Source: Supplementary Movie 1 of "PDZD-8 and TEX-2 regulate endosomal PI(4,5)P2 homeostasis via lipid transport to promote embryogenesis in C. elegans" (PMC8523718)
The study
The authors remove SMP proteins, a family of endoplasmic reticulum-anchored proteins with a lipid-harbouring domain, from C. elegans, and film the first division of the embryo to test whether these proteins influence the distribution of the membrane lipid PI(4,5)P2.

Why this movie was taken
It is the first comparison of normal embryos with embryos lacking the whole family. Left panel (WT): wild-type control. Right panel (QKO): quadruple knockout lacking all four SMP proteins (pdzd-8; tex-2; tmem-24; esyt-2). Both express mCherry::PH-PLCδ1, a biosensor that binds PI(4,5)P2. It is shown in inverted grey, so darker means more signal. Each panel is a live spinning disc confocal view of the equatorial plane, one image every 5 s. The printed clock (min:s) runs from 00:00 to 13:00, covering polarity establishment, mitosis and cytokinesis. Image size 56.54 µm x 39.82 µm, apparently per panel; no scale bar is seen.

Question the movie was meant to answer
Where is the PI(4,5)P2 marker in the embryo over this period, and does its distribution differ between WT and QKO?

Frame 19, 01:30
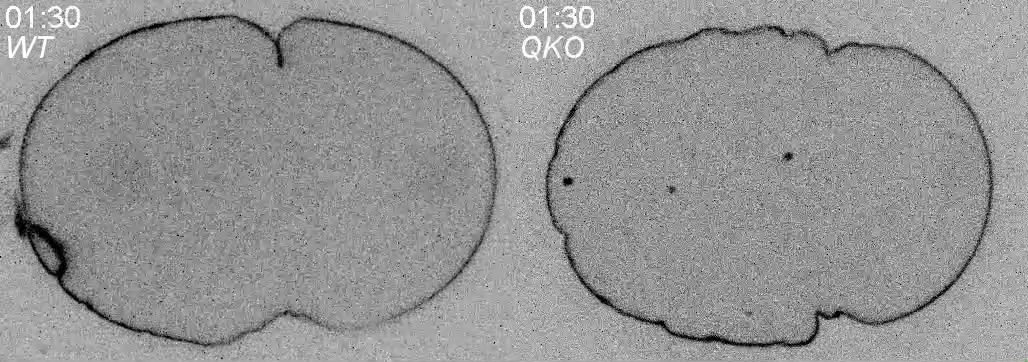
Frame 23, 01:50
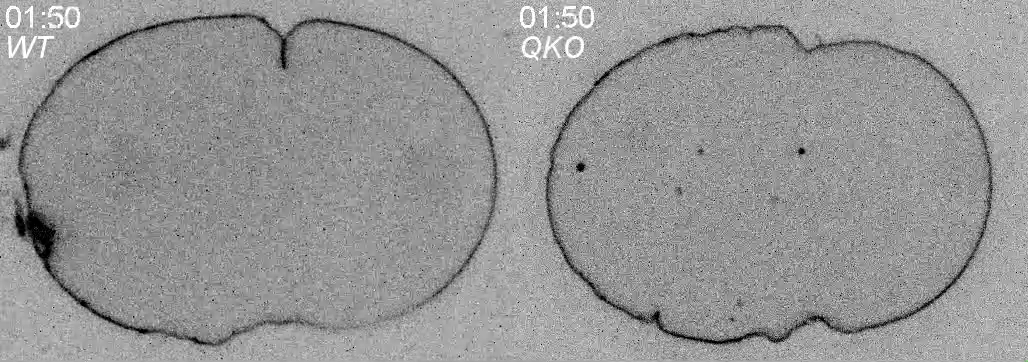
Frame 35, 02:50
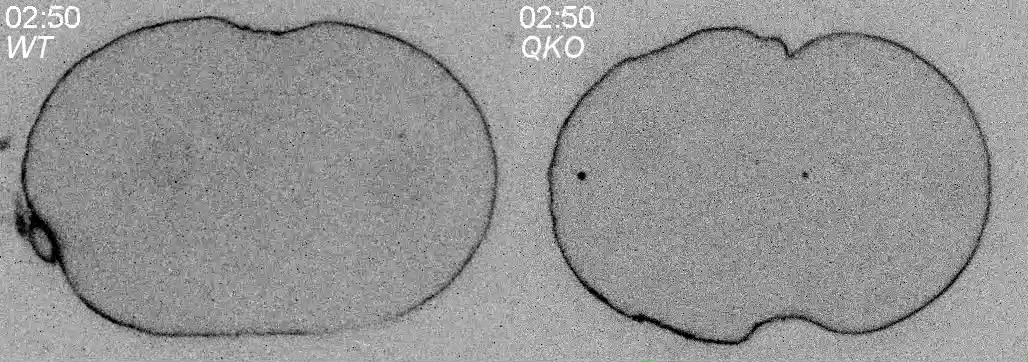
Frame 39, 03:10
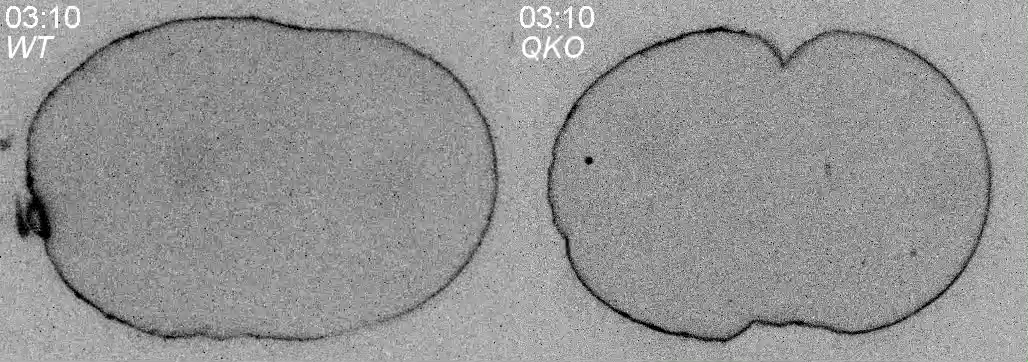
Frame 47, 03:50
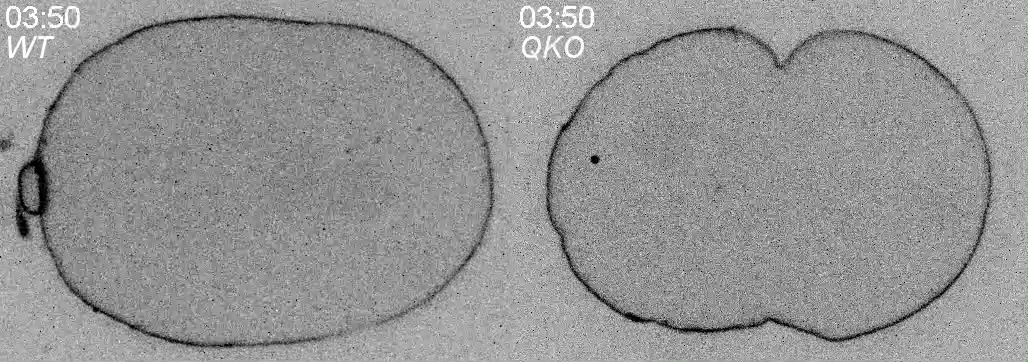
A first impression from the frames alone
The large anterior QKO body is first distinct next to the contracting anterior membrane and then moves steadily inward, as a body pinched from a cortical fold would. Seen: at 01:25 the body lies only about 1.5 µm inside the anterior membrane while that cortex folds. By 01:50 it is about 3 µm in, by 03:20 about 5 µm and by 05:10-05:30 about 6-7 µm. It stalls at about 01:50-02:55, and its last inward shift (about 3 µm, between the faint spot at 04:25-04:40 and the dark body at 05:05-05:10) overlaps the fast migration of the QKO maternal pronucleus. Known: in this zygote dynein moves organelles toward the centrosomes during pronuclear migration. The summary reports NMY-2 on about 40% of internal PH spots in another QKO embryo. Inference: contractile folds may shed membrane plus cortex, and dynein or flow then carries it inward. Scission itself is not visible, and focus gaps make the identity probable only.

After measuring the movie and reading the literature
Mutant vesicle drifts inward; pinching not seen
In one worm embryo lacking four lipid-transfer proteins, a large lipid-marked vesicle shows up near the front end and wanders about 5 µm inward over four minutes, but it appears already whole beside a smooth membrane, and nothing in the movies shows it being pinched from a membrane fold.

Embryos without the four SMP proteins carry PI(4,5)P2-coated vesicles in their cytoplasm. The first reader followed one near the anterior pole and proposed that it was pinched from a contracting membrane fold and carried inward. The deciding tests (fast 3D imaging, a lumen dye, blocked contractility in QKO) cannot be run on these files. This is one body in one embryo.

The vesicle and its rough displacement are real. About 1 µm wide, it is first distinct at frame 16 (01:15), 2.1 µm from the membrane, and lies 6.5 µm away at frame 67. Faint signal along one path bridges the fade, so it is very probably one object.

Its birth does not look like budding. The site is near background before frame 16, then at full contrast, beside a membrane without fold or neck. Such sudden appearance is common deep in the same cytoplasm: 10 of 87 bright detections appeared and 9 disappeared this way within one frame. Focus crossing explains that symmetry, though formation within 5 s or out of plane remains possible.

Its movement is not steady: 27 of 48 steps go inward, with a plateau from 01:50 to 02:55. Whether there is net drift is mixed: p ranges from 0.028 to 0.13 by test and starting frame, and long-time displacement grows faster than diffusion. Late on, about half of the 4.0 µm image shift is the embryo rounding up.

Other movies supply no scission (0 of 3 opened). In Movie 2 one deep anterior fold stands for over two minutes and flattens; small bodies sit near its tip but none buds from it in view. In the more severe unc-26; DKO; ocrl-1 RNAi background, ruffling is measured as abolished while vesicles greatly increase. Folding is not needed there; QKO is untested.

The likely account is ordinary: one of the endosomes the authors describe, for which dynamin depletion supports plasma-membrane origin in the sensitised background. The cause of the drift is open. Posterior cytoplasmic streaming is established, and 4 of 7 other interior tracks here and 13 of 16 in Movie 3 move posteriorly, but only 7 of 22 do in Movie 2. Dynein runs reported for early endosomes are 30-80 times faster than this average.

The paper shows and counts such puncta (Fig 1, Supplementary Fig 1) without a depth track or fold shedding. What is left is one vesicle's excursion, with no new mechanism shown.

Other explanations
(1) Pinched from a contracting fold, about 5%. FOR: about 2 µm from the membrane at first sight during the ruffling phase; later inward drift has some statistical support (p=0.028 in one of four tests); NMY-2 coats most such bodies. AGAINST: 0 scissions seen. One small resolved fold (f2-5) vanishes with no comparable body left; a faint dot 3-4 µm off at f5 was seen in that frame only. One deep Movie 2 fold lasts over 2 min and flattens; bodies ahead of its tip do not bud from it in view. A small NMY-2/PH spot does sit close to the tip for several frames (f12-21) and a faint speck beside it at f32, so shedding there is unseen, not excluded. In the unc-26; DKO; ocrl-1 RNAi background the paper measures ruffling as abolished (Fig 5b, n=26) while vesicles increase greatly (Fig 4b). Folding is not needed in that genotype; QKO itself is untested.

(2) Earlier dynamin-dependent endocytosis as ultimate origin, about 85%; compatible with the main reading. FOR: dyn-1 RNAi suppresses cytoplasmic PI(4,5)P2, in the sensitised background only; authors could not test QKO. Dynamin dependence does not by itself exclude scission of a larger fold.

(3) Dynein transport, about 15% for the late shift. FOR: it overlaps pronuclear migration; long-time MSD exponent 1.58. AGAINST: reported direct runs are 1.3 µm/s, against 0.015-0.04 µm/s here.

(4) Different bodies before and after 04:25, about 10%.

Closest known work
PMC8523718 (source, opened): nearest. Same bodies, endosomal markers, dynamin-dependent plasma-membrane origin in a sensitised background. Left as new: only one depth-versus-time track of one body, which shows no new mechanism.

PMC1876258 (opened, passages): early endosomes enriched at the anterior cortex and moving directly to centrosomes at 1.3 µm/s. Differs: EEA-1 endosomes, wild type, far faster.

PMC5552355 (opened, passages): dynactin-dependent RAB-5 endosome transport to centrosomes after pronuclear meeting.

PMC4966953 (opened, passages): central cytoplasm streams posteriorly and carries injected beads. Differs: no PI(4,5)P2 bodies.

PMC6679585 (opened, passages): filopodia and folds explain bright PH signal at the zygote cortex; no shedding found in the passages searched.

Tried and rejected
First contour trace latched onto the body and gave false distances under 1 µm; replaced. Start-depth statistics over all tracks dropped: WT membrane and polar-body detections contaminate them. "Drift indistinguishable from a random walk" was withdrawn after a noise-separated test gave p=0.028 from f16. "Six of seven tracks go posteriorly" was narrowed to 4 of 7 clearly so, and Movie 2 went against flow. The Movie 2 fold was checked as the best chance of seeing shedding. Searches for fold internalisation in the zygote found nothing relevant.

